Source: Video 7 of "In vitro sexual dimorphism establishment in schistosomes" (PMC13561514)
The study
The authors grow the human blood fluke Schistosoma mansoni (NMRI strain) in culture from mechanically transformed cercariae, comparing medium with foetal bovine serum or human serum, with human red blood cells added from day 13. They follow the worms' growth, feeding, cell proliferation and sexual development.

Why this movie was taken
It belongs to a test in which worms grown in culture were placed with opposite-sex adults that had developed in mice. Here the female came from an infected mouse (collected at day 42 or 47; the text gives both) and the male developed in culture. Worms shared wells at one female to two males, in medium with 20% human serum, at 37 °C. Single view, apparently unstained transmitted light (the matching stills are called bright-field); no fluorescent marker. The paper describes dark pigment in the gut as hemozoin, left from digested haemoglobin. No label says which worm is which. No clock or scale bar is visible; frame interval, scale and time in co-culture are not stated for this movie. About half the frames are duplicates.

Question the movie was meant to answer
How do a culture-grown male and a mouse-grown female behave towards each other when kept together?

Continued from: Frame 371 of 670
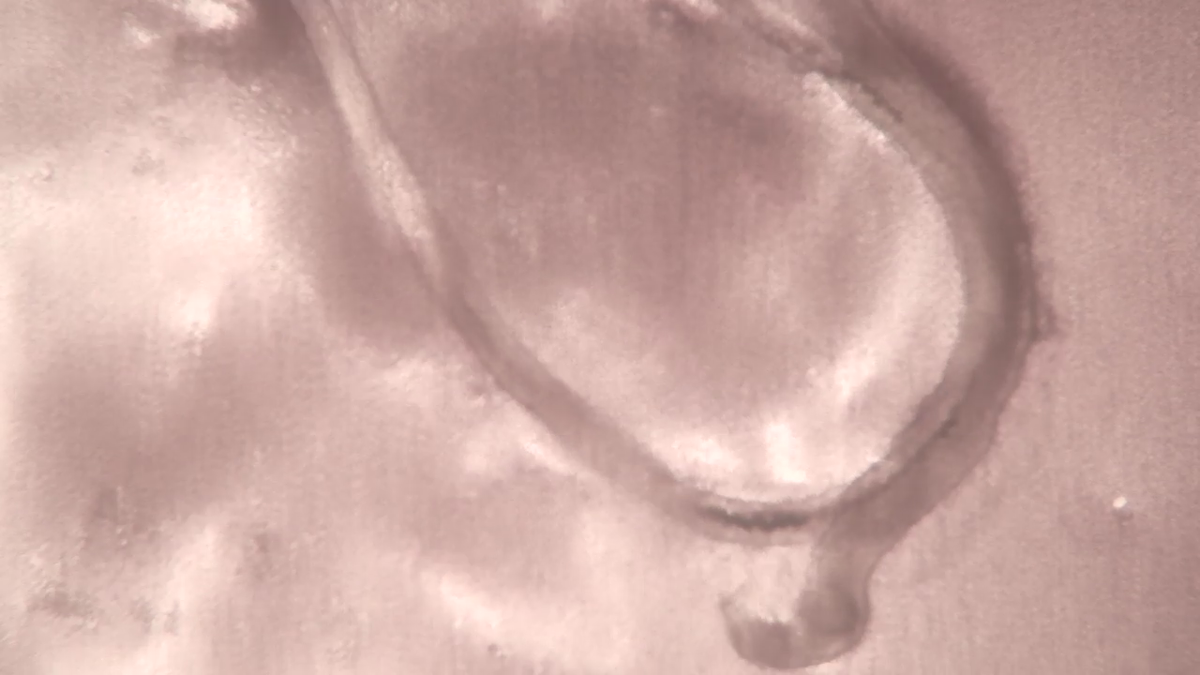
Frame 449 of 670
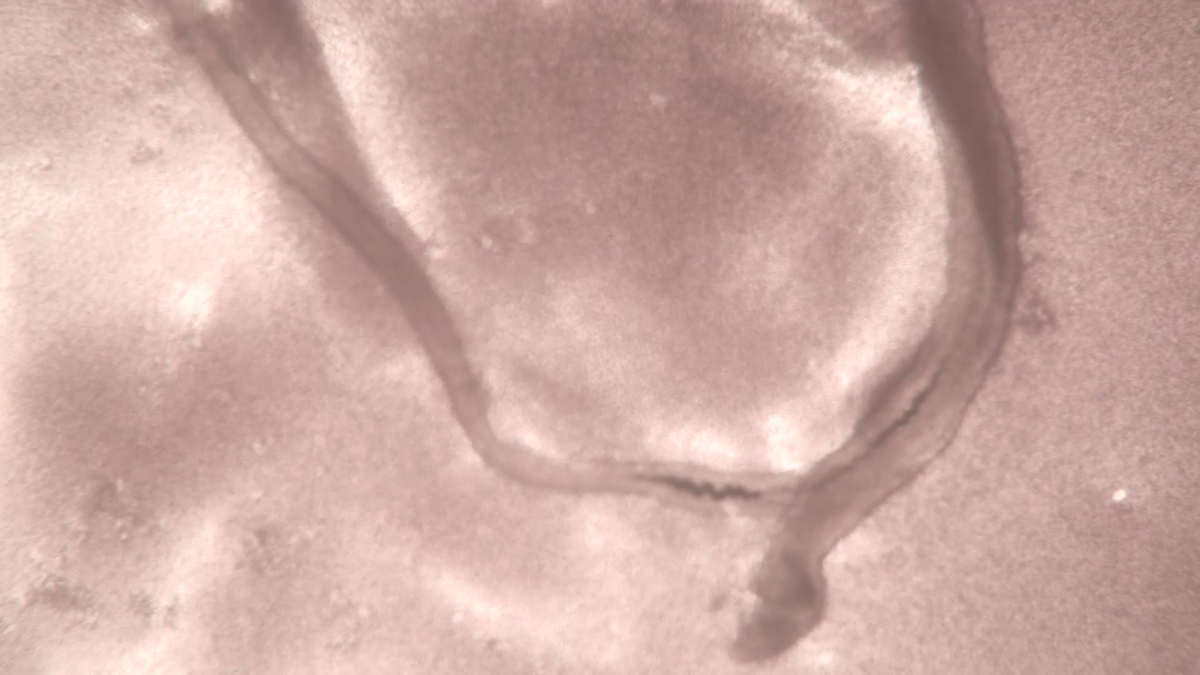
The male keeps hold of the female while his front end flexes repeatedly and his body bends into a new shape. His cup-like tip, probably the oral sucker, uncurls away from her early on, curls partly back toward her, uncurls again, bends in once more and is extended by the end. His upper arc straightens fairly quickly midway. Body-wall muscle probably drives both movements. The embrace survives every cycle of the head, which supports the idea that his folded body, rather than his mouth, grips her.

A dark flap now stands out along his inner edge, with the thin pigment streak running beside it. This is probably a canal fold lying alongside her gut, though clearer focus helps reveal it.

The female's free body develops a sharp bend, then abruptly swings outward late on. Her hemozoin plug moves with the junction and stays scalloped, giving little sign of slippage. A blurred second strand diverges from her far stretch; it could be her looped end or another worm.

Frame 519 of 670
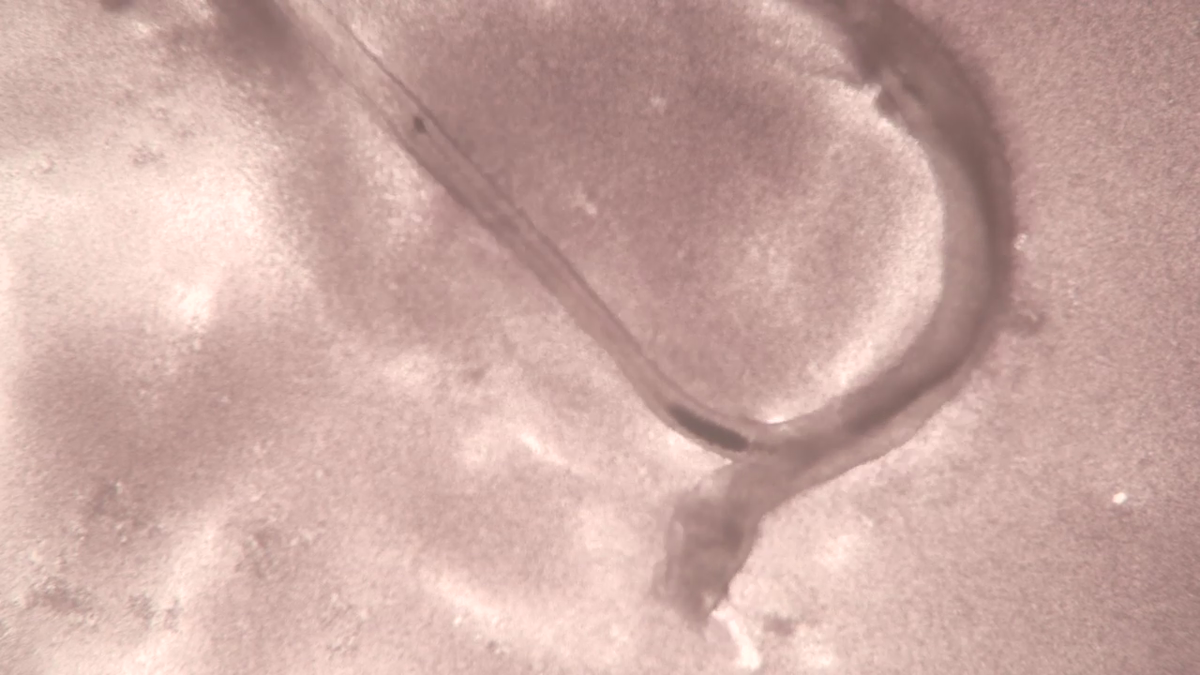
The female takes up slack in her free body, probably by contracting it, and the male shifts without letting go. At first he is nearly still while her far stretch sways gently from side to side. Her bend then opens, slowly and then quickly, and she ends up almost straight between the junction and her far stretch. A hemozoin speck that comes into view just before this ends up closer to the plug beside the male, even in a straight line, although the body between them has straightened. This fits longitudinal muscle shortening her, although gut transport of the speck or tilt could contribute.

As she straightens, the plug loses its scallops and becomes smooth, about a fifth shorter and roughly half as thick again. Her gut contents are therefore being packed together as her body shortens, probably within a relaxed, wider stretch of gut.

Late on, the male's presumed head swings and broadens, and his canal flap and inner streak blur into a dark band, so he may be rolling as well as bending, though focus contributes. The embrace survives this joint movement. The blurred strand beside her far stretch remains unidentified.

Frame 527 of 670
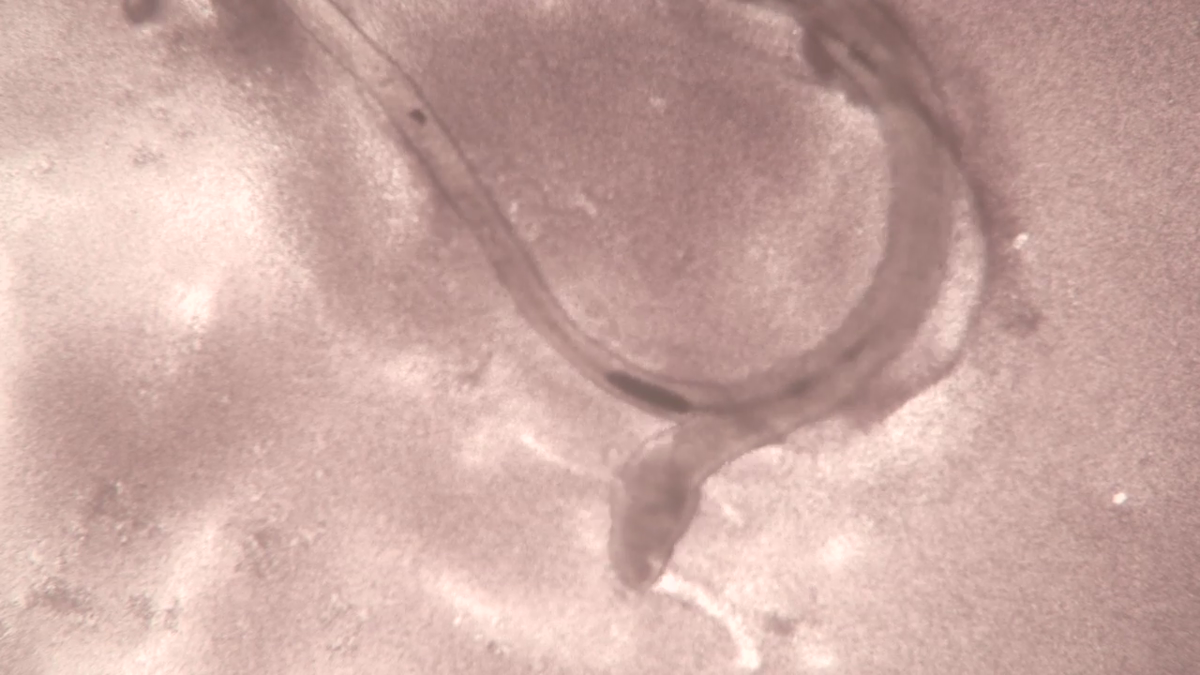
The male bends his trunk inward while still holding the female near his front end. As his arc pulls away, a thin, pigment-free edge stays behind where his outer side had been, and the gap between them widens steadily. The edge holds its place against the background while he moves, so it is probably the rim of settled cells or debris that had been moulded against him, rather than a canal fold or a loop of the female. Longitudinal muscle along the inner side of his body probably drives the bend.

Hemozoin inside him gives clearer evidence about the embrace. The dark band of the last note resolves into small clumps, linked by a fine trace to the plug outside the junction, which supports one continuous gut threaded along the male, though a roll may simply have revealed it.

The junction, plug and male's head move together toward her far end, while her gut speck stays nearly still. The stretch between therefore shortens and curves, probably from the male's push plus contraction of her body wall. The grip at the junction holds through the bend.

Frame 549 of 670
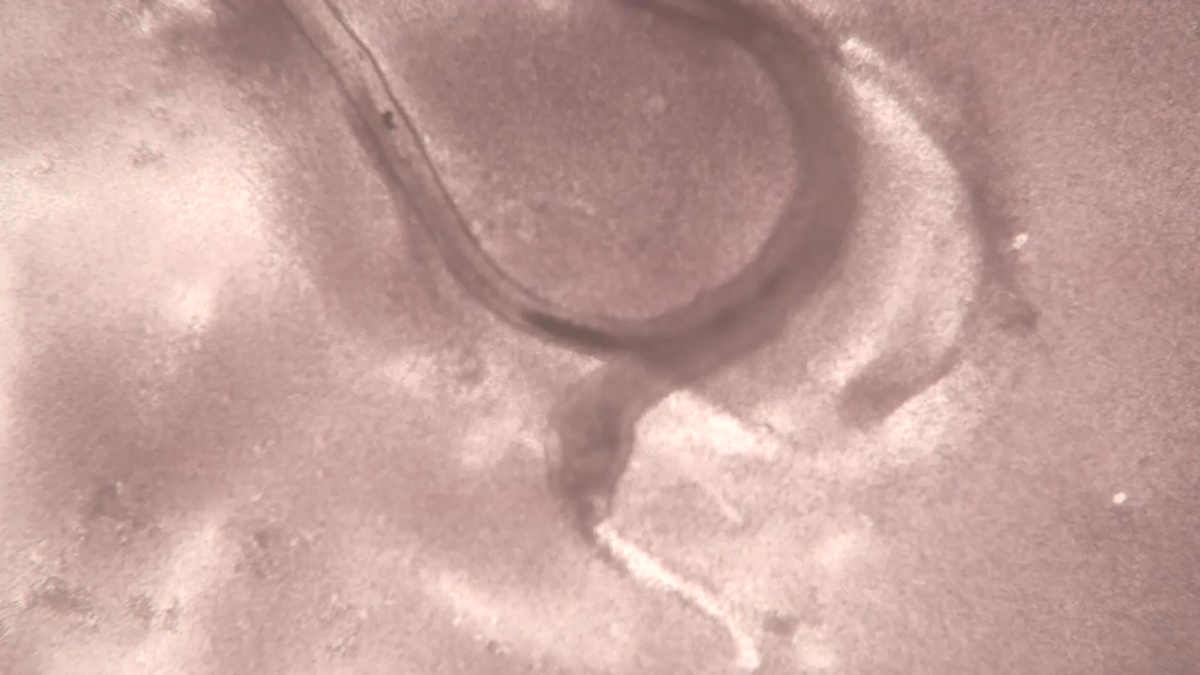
The pair moves as a unit: the male tightens his curve and carries the female's held part with him, so the embrace survives another active bend. His arc, head and junction move toward her far end in two early steps, then change more slowly. Longitudinal muscle on the inner side of his body probably drives the bending.

The hemozoin plug stays just outside the junction, while her gut speck moves much less. The distance between them shrinks again, by about a fifth, so her free body is probably still shortening or being compressed by his push, without obvious slipping through his grip. The plug itself stays short, thick and smooth. Inside his outline, the pigment clumps blur into a longer streak; her gut contents may be spreading, though focus softens late.

The edge left along his former outer side still keeps its place, and its lower end now stands free of him. This supports settled cells or debris, and gives no reason to think his canal has loosened.

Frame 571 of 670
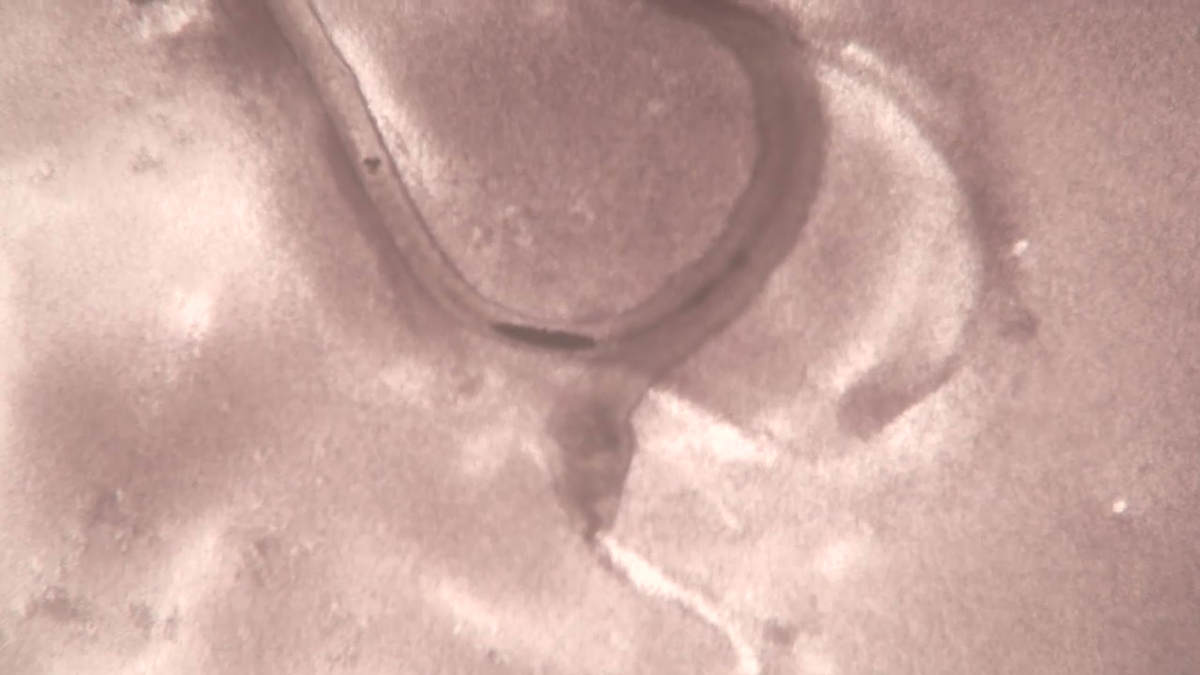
The female is probably shortening her free body while the male draws his curve inward, so both partners move and the embrace holds. Her gut speck travels steadily toward the junction as her hemozoin plug, carried with his arc, moves toward the speck. The male's push alone would not pull the speck toward him, so this favours contraction of her own longitudinal muscle. A kink in her body edge seems to shift with the speck, making gut transport a weaker explanation.

The plug keeps its place just outside the junction, with no clear slip. It stays compact, with only a faint serration along one edge, and its inner end becomes distinct from the pigment inside the male. That pigment resolves into a streak and a small clump, lying in a narrow strand along his body, probably her gut within the canal. Sharper focus at this level accounts for some of this.

The male's head barely moves while his neck and trunk swing, so he bends mainly behind the head. The outer band again stays behind, supporting the debris reading.

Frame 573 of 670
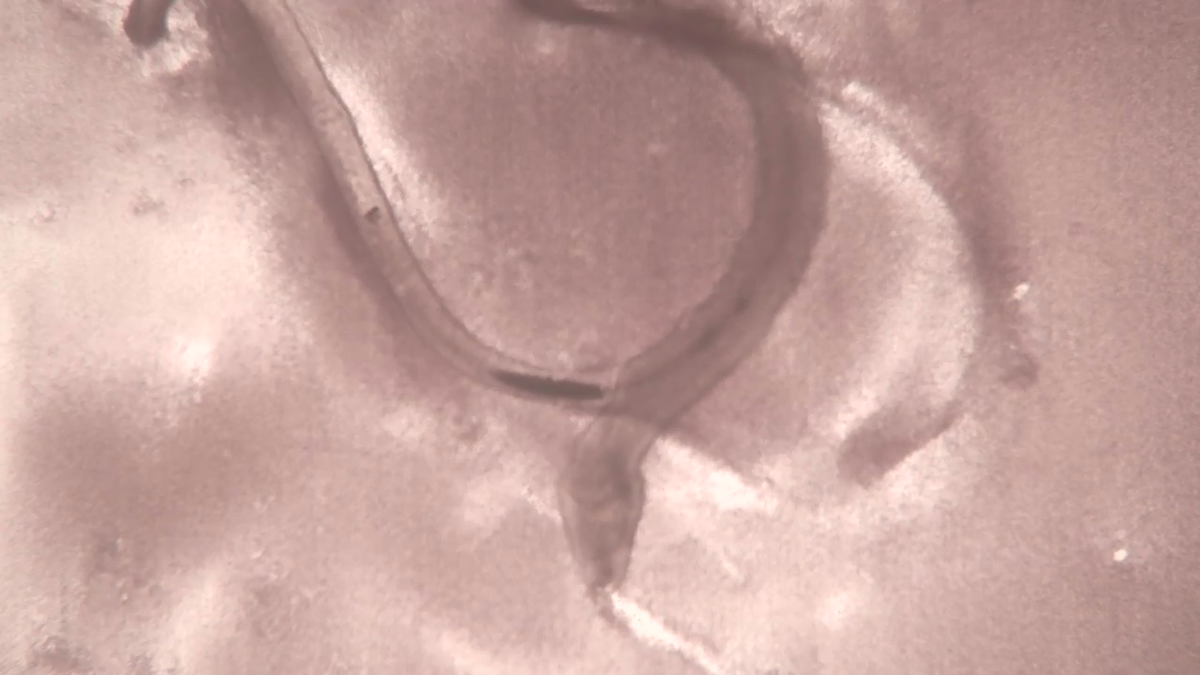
The pair holds its embrace without visible slip or new contraction over this very brief step. The female's plug and gut speck, the male's arc and the pigment inside him all shift almost exactly with the background, so the female's shortening is not measurably continuing. Her plug's inner end reaches slightly farther toward the male, but clearer focus could explain so small a change.

The male's front end shows more of its structure: a tapering head with a layered outline and inner folds, set off from the trunk, while a distinct lip crosses the female where she enters him. That lip is probably the front edge of his canal, which supports his trunk folds, rather than his mouth, holding her. His head tip shifts slightly sideways, perhaps a weak flex.

The shift also exposes a dark line along his farther trunk, possibly her gut or a canal fold, and a dark, blunt end beside her far stretch. That could be her own looped end or another worm.

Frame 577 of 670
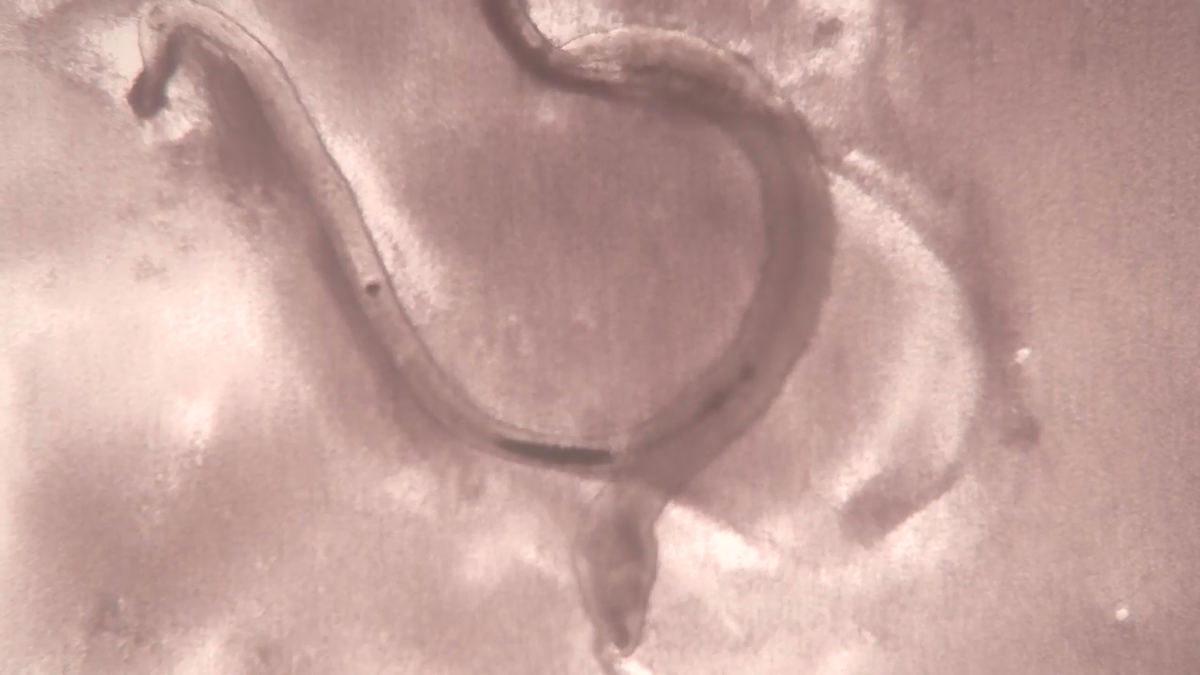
The pair keeps its embrace, and the female's free end is now probably her head. Her free body comes into view as a pale tube that turns sharply back and ends in the dark, blunt tip, so the tip is hers and the second-worm explanation is unlikely. A small ring lies at the bend, a short way behind the tip. This is probably her ventral sucker, with the tip carrying her oral sucker. The ring resembles the ventral sucker on the free front end of the female in the same study's movie of a culture-grown pair. Her head then emerges at the male's head end, the usual parallel orientation of paired schistosomes, and her hind body lies in his canal.

At the male's rear, a slender dark strand runs along his inner side and continues beyond his broad, pale-edged trunk. This fits her leaving the hind end of his canal, although his own tapering tail remains possible.

These parts are revealed by a shift of the field. Her plug and gut speck move almost together with the background, so there is no clear slip or further shortening. Only the male's head tip swings slightly sideways, probably a weak flex of the neck muscles while the trunk holds on.

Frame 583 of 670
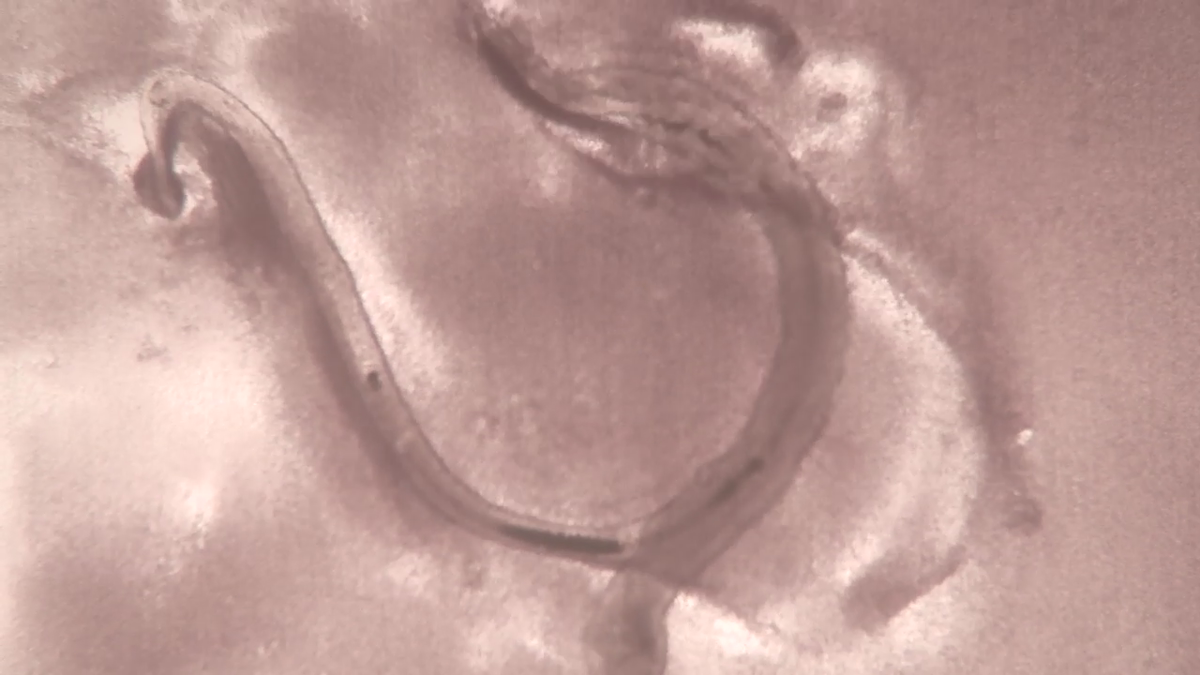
The male draws his hind trunk outward and its surface becomes ridged, while his front hold on the female stays put. Over the interval his rear shifts by about half its own width away from the inside of the loop, and its smooth, pale surface is replaced by lengthwise folds. Body-wall muscle is probably reshaping him and may be unrolling the edges of his canal there, though rolling and sharper focus could add to the ridges. A thin edge is left on the inner side with a pale gap beside it. It keeps the line his flank had occupied, so it is probably an imprint in settled cells rather than part of him.

A broken pigment line comes into view along the middle of the folded trunk. It lies in a course that could continue the female's gut, so she probably extends this far within his canal. The dark strand on his inner side could be more of her or his own tail.

After allowing for the field shift, her plug and gut speck barely move relative to each other, so she shows no clear slip or shortening. Her free tip curls further inward and looks rounder while the ring behind it stays in place, so she is flexing the head region alone.

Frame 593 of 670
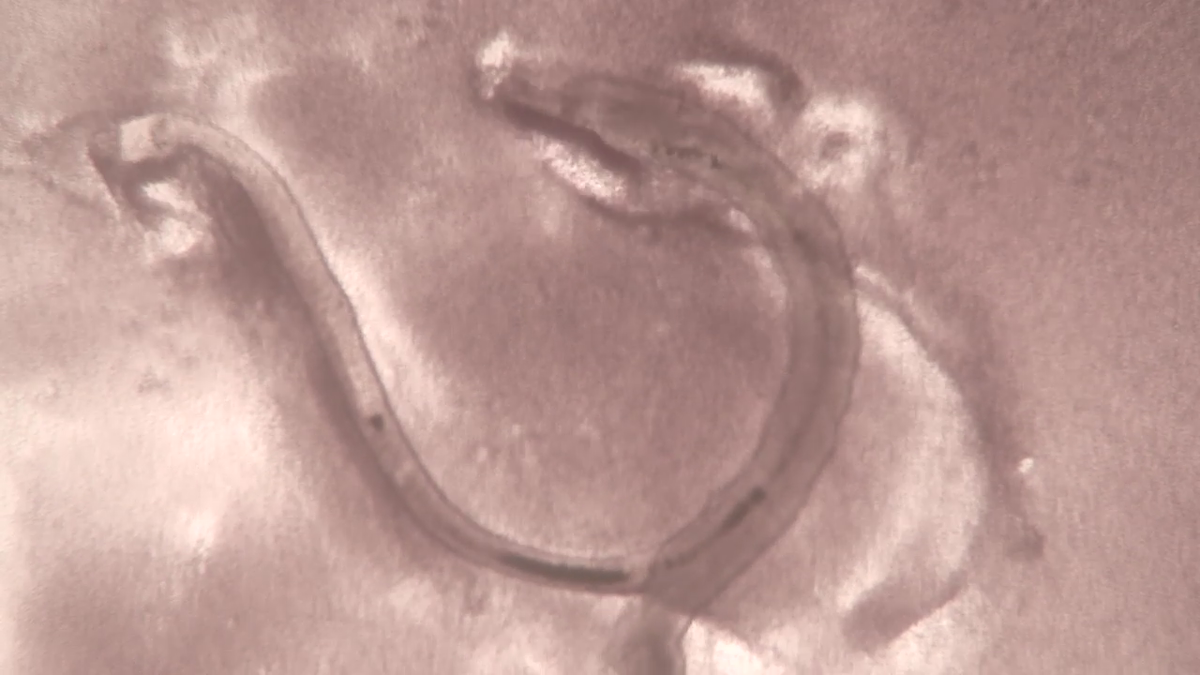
The female uncurls her head end while the middle of the embrace stays steady. The tip remains curled at first, then flips outward quickly and stays extended, its end flared and dark beyond a pale stretch. Local body-wall muscle probably drives this, as the ring at the bend and the body behind it hardly move. The flare is probably her oral sucker, though it is too blurred to be certain. Allowing for the field shift, her gut speck and the hemozoin plug keep the same separation, and the plug keeps its place at the junction, so she neither shortens nor visibly slips.

At the male's rear, his arc eases further outward and the pale gap widens between him and the edge left behind in the settled layer. The pigment inside his hind trunk sharpens into a short, zigzag row of granules like those seen earlier in the strand beside his tail. This supports the female's gut lying within his hind canal, though clearer focus helps reveal it. The dark strand along his inner side straightens and shows an apparent end just beyond his trunk, so it could be his own tapering tail, or her body turning out of focus.

